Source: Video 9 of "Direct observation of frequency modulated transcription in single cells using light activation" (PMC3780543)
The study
Human U2-OS cells carry a chimeric ecdysone receptor and an integrated reporter gene switched on by the steroid ponasterone A. The authors use live and fixed single-cell imaging, and a light-activated ligand, to ask how steroid availability relates to transcription of one gene.

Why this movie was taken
It is one of the uncaging examples. Cells were kept overnight in 100 μM DMNB-ponasterone A (caged ligand), rinsed three times, then a nucleus-sized UV laser spot was given (40 pulses, 100 Hz). The yellow arrow at 0 min probably marks the targeted cell; the caption does not say. MS2-YFP fills all nuclei (grey, green in the final colour frame) and gathers into a bright spot where reporter RNA is being made. The reporter's protein is CFP sent to peroxisomes (blue); CFP was imaged only as an endpoint. Maximum projections of 28 planes, 0.5 μm apart, every 30 min, 0 to 900 min, 37°C. Scale bar 4 μm.

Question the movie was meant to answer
After local uncaging, what happens to the targeted cell and its neighbours over 15 h, and which cells, if any, express the reporter?

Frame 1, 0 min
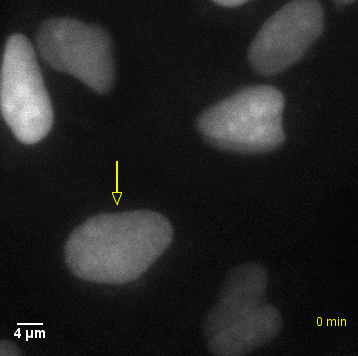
These human U2-OS cells carry a reporter gene that stays largely silent until ponasterone A binds the chimeric ecdysone receptor, which then activates the promoter. MS2-YFP, a coat protein held in the nucleus, binds hairpin repeats in the new RNA, so an active gene should gather it into one compact spot above the free pool. Exported RNA is translated into CFP that enters peroxisomes, a later record of productive expression. Cells loaded overnight with caged steroid should keep some after rinsing; UV removes the cage, releasing active ligand in or near one nucleus. The experiment asks whether that pulse switches on the target's gene, how long any response lasts, and whether neighbours respond, since a small lipophilic steroid could leak out and either reach them or be diluted away.

At 0 min the reporter looks silent in the target: MS2-YFP is spread almost evenly through the arrowed nucleus, with no distinct transcription site. The neighbours contain different amounts of MS2-YFP, probably reflecting expression level more than gene activity. The brightest nucleus and the notched one have several broad, bright patches, which look more like uneven coat-protein distribution or nuclear thickness than a single active locus, though a weak site could hide there. CFP is not imaged yet, so earlier leaky expression cannot be excluded.

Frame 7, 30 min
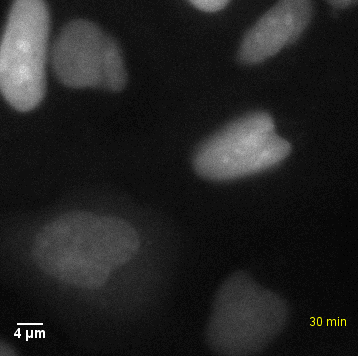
The targeted cell has not visibly started making reporter RNA 30 min after uncaging, but its nucleus no longer confines MS2-YFP so well. The nucleus has dimmed and become indented, while a faint haze of coat protein now fills the surrounding cytoplasm. The nucleus has lost about a third of its signal while most neighbours hardly dim, and roughly half of that loss reappears in the haze, so the protein has mainly leaked out rather than bleached.

Two explanations fit. The cell may be entering mitosis: in HeLa cells, nuclei buckle inward during prophase, just before the envelope breaks down (PMC10338514), and a leaky, indented nucleus could be an early stage of that. Alternatively, the UV dose may have damaged the envelope or made import less effective. Nothing here reports damage, and one image cannot separate these. Export bound to reporter RNA seems less likely without a visible transcription site.

The neighbours show no comparable haze, so the change belongs to this cell, although their nuclei also shift and change shape as the cells move. The notched nucleus carries similar patches along as it turns, supporting a persistent internal distribution of MS2-YFP rather than newly induced transcription.

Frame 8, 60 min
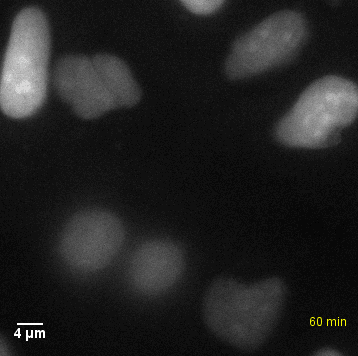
The targeted cell has most likely divided. Its single indented nucleus has been replaced by two adjacent, rounded bodies, each smoothly filled with MS2-YFP. They are only about 9 and 8 µm across and sit in a dimmer haze that spreads well beyond them. That is small for whole rounded U2-OS daughters, so they are more likely newly forming nuclei that are already gathering coat protein back from the cytoplasm. Their soft edges fit daughters that are still rounded and tall. Fragmentation of a dying cell is less likely given such a matched pair. The leak at 30 min now reads best as the nuclear envelope opening at mitotic entry; UV damage is no longer needed to explain it.

Neither body shows a transcription site. That does not show that uncaging failed: mitosis generally shuts down transcription, so any response may have to wait until the daughters are fully back in interphase, having probably shared the remaining steroid.

The neighbours still show no new compact site. The notched nucleus has travelled over 10 µm, carrying its broad patches, and has a faint lobe at its notch, perhaps a bleb or fold.

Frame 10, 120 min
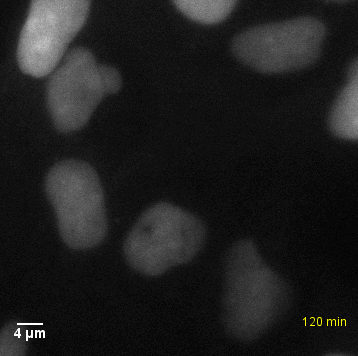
The two daughters are now in interphase, with nuclei that hold MS2-YFP sharply again, which strengthens the case for division over death. By 90 min the soft, round bodies with a surrounding haze had become sharper-edged ovals of about 90 to 100 µm² each, as expected once the envelope reseals, import clears coat protein from the cytoplasm and the daughters flatten. Their centres moved from about 11 to 15 µm apart between 60 and 90 min and have stayed near that distance, while one nucleus has elongated by 120 min. The other keeps a dark pocket first seen at 90 min, probably a nucleolus excluding MS2-YFP.

Neither daughter shows a clear compact transcription site. With interphase nuclei present for at least about 30 min, mitotic silencing alone becomes a weaker explanation. The promoter may still need time to reactivate, or the released steroid may be too dilute after leaking out and being shared; weak RNA output could also be hidden by the free coat-protein pool.

The neighbours also show no clear site. Patches in the brightest nucleus have softened, fitting uneven coat protein rather than transcription, while the lobed nucleus beside it keeps reshaping.

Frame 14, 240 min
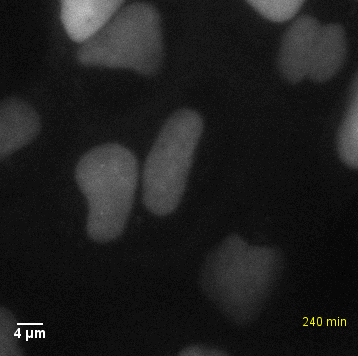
The first daughter shows the earliest candidate transcription sites of the movie, four hours after uncaging. Its nucleus contains two compact MS2-YFP specks at 240 min, one toward each end, each less than a fifth brighter than the surrounding coat-protein pool. They could mark weak reporter transcription, but single RNAs or aggregates would look similar, so persistence at the same places is the test. The second daughter has no clear speck. Both have kept compact, MS2-YFP-filled interphase nuclei for over two hours, so a response that waited for recovery from mitosis would be expected about now; steroid loss, dilution or a slow response could still explain how little there is. The nuclei have moved back side by side, and the second has stretched into a rod, probably as the cells spread and migrate. The second daughter's dark pocket has faded, making its nucleolar identity less certain, though a projection can hide a nucleolus.

Neighbours lack a clear site. The lobed nucleus nearly pinched off its lobe at 150 min, then drew it back by 210 min, favouring a connected nuclear lobe over a separate micronucleus. The upper neighbour's deep cleft at 240 min could likewise be nuclear folding; nothing yet shows division.

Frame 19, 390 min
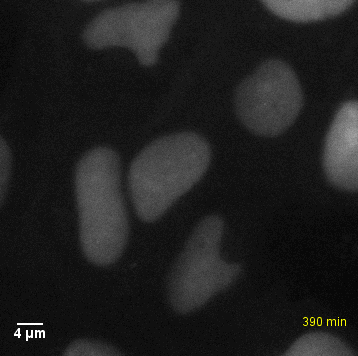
Six and a half hours after uncaging, both daughters have shown MS2-YFP specks that return to the same places in their nuclei, as intermittent weak transcription at a fixed gene would. In the second daughter, a speck near the nucleus's tip is present at 270 and 300 min, and another, toward the opposite end, at 300 and 360 min. In the first daughter, the upper of the two 240 min specks is visible again at 270 and 330 min. None stands out at 390 min. Each is only about a fifth brighter than the surrounding pool, so any output is low or sparse; coat-protein aggregates fixed in the nucleus could look alike, and two places per nucleus fits a single gene poorly. The images do not show whether little steroid remains or the promoter is simply active in brief bursts.

The daughters stay side by side but exchange shapes: the first nucleus narrows into a rod while the second widens, suggesting reversible cytoskeletal squeezing as the cells move. The upper-right neighbour's cleft smoothed out by 300 min, leaving one rounded nucleus, which supports folding over division. The neighbour below the daughters deepened its existing notch, probably through similar local pressure. No neighbour shows a convincing transcription site, so there is no sign that steroid escaping from the target has activated them.

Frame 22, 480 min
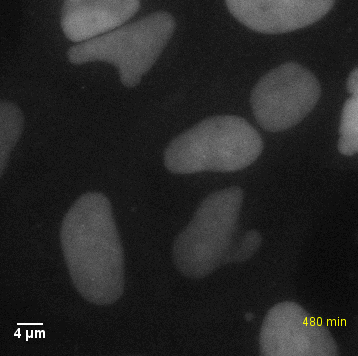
Both daughters again carry MS2-YFP specks, and these sit where earlier ones did, so a low level of reporter transcription becomes more plausible. In the first daughter, one speck toward each end of the nucleus keeps its place from 420 to 480 min as the nucleus broadens, matching the pair seen at 240 min. In the second, two specks are visible at 420 min, one near each end. The trailing one is sharpest at 450 min, about a quarter above the surrounding pool, and weaker by 480 min, as a burst at the gene would look; the leading one is not clear after 420 min. Two well-separated specks in each sister fit a single gene site poorly. Inheritance of the reporter at two places is possible, and so are anchored coat-protein aggregates; freely diffusing RNAs would not keep their positions.

The daughters have also migrated apart, the second reaching its upper-right neighbour. The lower neighbour's notch has deepened into a side lobe that still joins the nucleus at its base, and the bright nucleus at the right edge has become constricted, probably by cytoskeletal squeezing. No neighbour shows a convincing site.

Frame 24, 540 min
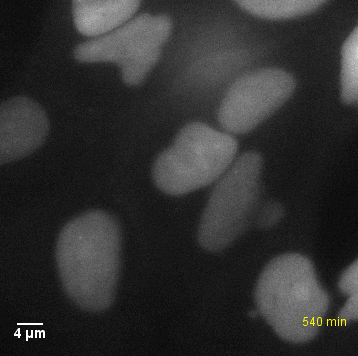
The first daughter keeps its upper MS2-YFP speck through 510 and 540 min, about two hours without a gap in the half-hourly images, making a weakly active reporter gene more plausible there. Its lower speck is not visible in these two frames; since it has gone and returned before, it may be between bursts or hidden by slightly softer focus. The speck stays tiny, so sparse, low-level transcription is the most it supports; a stable coat-protein aggregate could look the same. The second daughter shows two specks at 510 min, at the trailing and leading places occupied at 420 min, so this nucleus too returns to two fixed sites. Neither is clear at 540 min, when the nuclear edges are also softer, so defocus may hide them.

A similar speck in the lower neighbour at 540 min cautions against linking every speck to uncaging: it could be aggregation, leaky transcription or a response to escaped steroid. That neighbour's lobe now looks nearly separate, so a micronucleus is possible, though a thin bridge may remain.

The second daughter is wedged between two neighbours, its nucleus indented and shortened, probably by crowding. The diffuse glow above them probably comes from an out-of-focus cell, perhaps rounded or floating.

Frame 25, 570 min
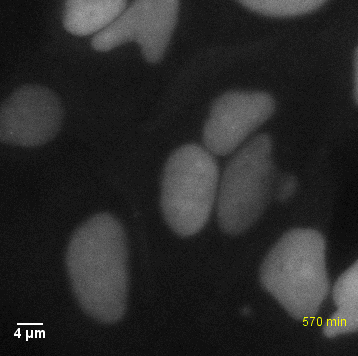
The first daughter's candidate transcription site is no longer clear, but this says little about whether the gene has switched off. The nuclear edges of both daughters are softer at 540 and 570 min than at 480 min, so its MS2-YFP speck, seen through 540 min, may be lost to focus as easily as to the end of a sparse burst. The second daughter still shows no distinct site.

Similar specks also occur outside the target lineage. The dim neighbour at the left carries one in both frames, at 570 min as sharp as the daughters' better ones, so focus is not equally poor everywhere; the upper-right neighbour now shows a fainter one. The lower neighbour's speck has faded. Such specks could be leaky transcription, a response to escaped steroid, or coat-protein aggregates, so no single speck marks a response specific to uncaging, although so far the daughters have shown them far more often.

The second daughter's indented nucleus has turned and relaxed into a smooth oval, so crowding deformed it reversibly. The lower neighbour has moved up beside it, its dim lobe keeping pace, which supports a micronucleus or tethered lobe of the same cell. The out-of-focus glow has gone, favouring a floating or moving cell.

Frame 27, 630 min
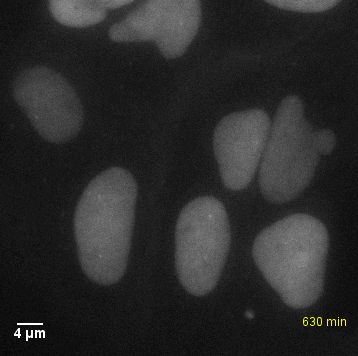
Both daughters of the targeted cell again hold compact MS2-YFP specks at places they occupied before, so weak, recurrent reporter transcription gains support. In the first daughter, one speck toward each end of the nucleus appears at 600 min and keeps its place at 630 min, the lower one clearer; these are the two positions seen from 420 to 480 min. In the second, a speck near the upper end sharpens over the same interval as the nucleus migrates away from its neighbours, probably at the site that was leading at 510 min. Their return as nuclear edges sharpen suggests that defocus contributed to their loss at 570 min.

Two sites per nucleus is a difficulty for a single-gene reading. A duplicated reporter locus is possible, but so are stable coat-protein aggregates. The dim left neighbour also keeps a speck as clear as the daughters', so these signals are not unique to the target lineage, and leaky transcription or escaped steroid remain options.

The lower neighbour's side lobe now joins its nucleus at a broad neck, favouring a tethered lobe over the micronucleus I considered, unless overlap hides a gap.

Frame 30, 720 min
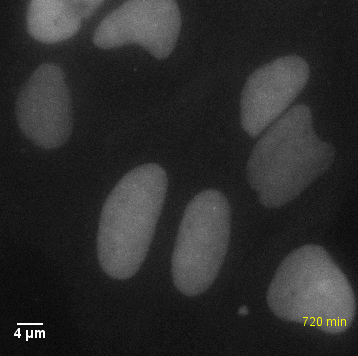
Both daughters of the targeted cell still look weakly and intermittently active twelve hours after uncaging, each at the same two places in its nucleus. The second daughter gives the steadier signal: one MS2-YFP speck near the nucleus's upper end lasts from 630 to 720 min, while a lower one, clearest at 660 and 690 min, is lost by 720. The first daughter shows both specks strongly at 660 min, but both weaken by 690 and only a faint upper one remains at 720.

Two recurrent places in both sisters could mean that each inherited the reporter at two loci, easing the two-site difficulty, but this is a guess; coat-protein aggregates remain possible. The specks rise only about 15 to 25% above the local pool. That is close to the site marked in a companion uncaging movie of this reporter, but well below the brightest bursts, near 60%, in a companion movie with steroid kept in the medium. Low brightness therefore does not rule out real transcription; it suggests short or sparse bursts.

Among the neighbours, the dim left nucleus has two specks at 660 min but none clear by 720. The lower neighbour's side lobe merges broadly into its nucleus by 720 min, now strongly favouring a tethered lobe over a micronucleus.

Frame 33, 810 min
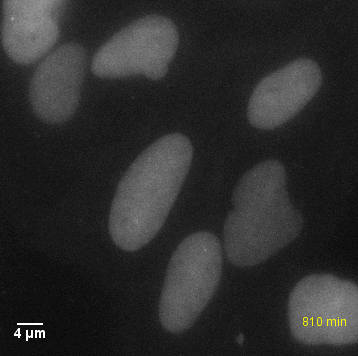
Both daughters of the targeted cell continue to show weak, intermittent signs of reporter transcription at 13.5 hours. In the second daughter, the MS2-YFP speck near the nucleus's upper end is at its sharpest at 750 min, not distinct at 780 and back in the same place at 810, even as the nucleus migrates. Nuclear edges soften at 780 min, so defocus explains the gap better than a gene switching off. The first daughter regains a lower speck at 810 min, close to its earlier position. Such fixed positions suggest a locus or anchored aggregate rather than freely diffusing RNAs.

Some cells outside the target lineage have comparable specks: the dim left neighbour carries one again at 750 min, and the bright upper-left nucleus has an equally distinct one at 810. What sets the daughters apart is frequency. From 240 to 810 min clear specks occur in most of the first daughter's images and more than half of the second's, but in none of the upper-right neighbour's and only two of the lower neighbour's. This favours a stronger response in the target lineage, with leaky transcription, escaped steroid or aggregation as sources elsewhere.

The lower neighbour has moved from the upper-right nucleus to the second daughter, its lobe still broadly joined, while the upper neighbour's concavity has partly filled out, again fitting reversible nuclear deformation.

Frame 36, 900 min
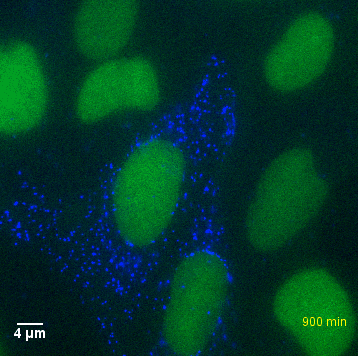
Both daughters of the targeted cell have evidently made reporter protein: CFP-filled peroxisomes crowd their cytoplasm and cap their nuclei, while neighbours show almost none. Within 3 µm of the nuclear edge, peroxisomes number about 0.5 per µm² around the first daughter and 0.4 around the second, against 0.05 or fewer around visible neighbours. CFP accumulates, so it records output that MS2-YFP spots, sampled every 30 min, can show only weakly or miss. The recurrent specks, both visible again in the first daughter at 840 min, are therefore more credible as transcription, though unproven. Similar specks in the dim left neighbour at 840 min and the upper neighbour at 870 min, without clear CFP, were probably aggregates, very weak output or too recent to have built up protein.

Activation in both sisters suggests that released steroid, or the activated state, passed through division, while too little reached neighbours to induce visible CFP. Unseen cell borders prevent a fair comparison of the sisters: the dense cap over the second nucleus may partly belong to the first cell, but peroxisomes also flank its other sides. Without CFP at 0 min, inherited leaky expression cannot be excluded, nor can the timing of transcription be fixed.

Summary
Ponasterone A binds the chimeric ecdysone receptor, which activates the reporter gene. MS2-YFP gathers on new reporter RNA, and CFP in peroxisomes records accumulated protein. At 0 min the targeted nucleus showed no transcription site. By 30 min it had dimmed and indented, with MS2-YFP in its cytoplasm, best read in hindsight as mitotic entry. By 60 min two matched rounded bodies, 8–9 µm across in a cytoplasmic haze, had replaced it, and by 90–120 min these were clear interphase nuclei, so the cell very probably divided just after uncaging. The daughters then migrated and reshaped their nuclei without a bright transcription site. From 240 min in the first daughter and 270 min in the second, tiny MS2-YFP specks came and went, but each nucleus used the same two places for hours. Similar specks appeared in some neighbours, usually less often. At 900 min, CFP-filled peroxisomes crowded the cytoplasm around both daughters but hardly any of the neighbours. Reporter RNA had therefore been made and translated in this lineage, probably through weak or intermittent transcription that the half-hourly images only partly captured.

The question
The movie answers this partly. The targeted cell divided (30–120 min), and at 900 min peroxisomal CFP was abundant around both daughters (about 0.5 and 0.4 peroxisomes per µm² next to the nuclei), against 0.05 or fewer around visible neighbours. This supports a response confined largely to the target lineage and argues against enough steroid spreading to induce neighbours visibly. MS2-YFP specks point the same way: from 240 min they were clear in more than half of the images of each daughter, but in none of the upper-right neighbour's and two of the lower neighbour's. They suggest activity from about 4 h on, yet do not fix when transcription began or stopped, and the dim left neighbour carried a recurrent speck without clear CFP. Without CFP at 0 min, leaky expression inherited from the mother cannot be excluded. The link to uncaging also assumes that the arrow marks the irradiated cell. A companion uncaging movie ends the same way, with CFP in one central cell and not its neighbours, but neither includes a control without irradiation or without caged ligand.

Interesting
1. The targeted cell divided within an hour of a UV pulse. It was probably already in late G2, past the point where damage would delay entry. Division is very likely; tolerance of the pulse is a guess. Chromatin and cell-cycle reporters, damage markers and mock-irradiated controls would test it. Tracking sisters against unrelated targeted cells would show whether they inherit steroid or an active promoter state; washing steroid out after division would help separate these.

2. Each sister's specks returned to two fixed nuclear places, only 15–25% above the coat-protein pool. That is close to the site marked in the companion uncaging movie (about 25–30%) and below the brightest bursts under continuous steroid (about 60%). I am fairly sure the places are fixed, moderately sure they are reporter loci, and unsure why there are two: a duplicated or replicated locus, or anchored aggregates. RNA FISH with DNA FISH for the reporter, faster imaging and a CFP time course would decide.

3. The lower neighbour's nuclear lobe nearly detached around 540 min, then merged broadly by 720. A tethered lobe reshaped by cytoskeletal forces is likely, though overlap could mislead. Lamin and DNA labels, with actomyosin inhibition, would test this.

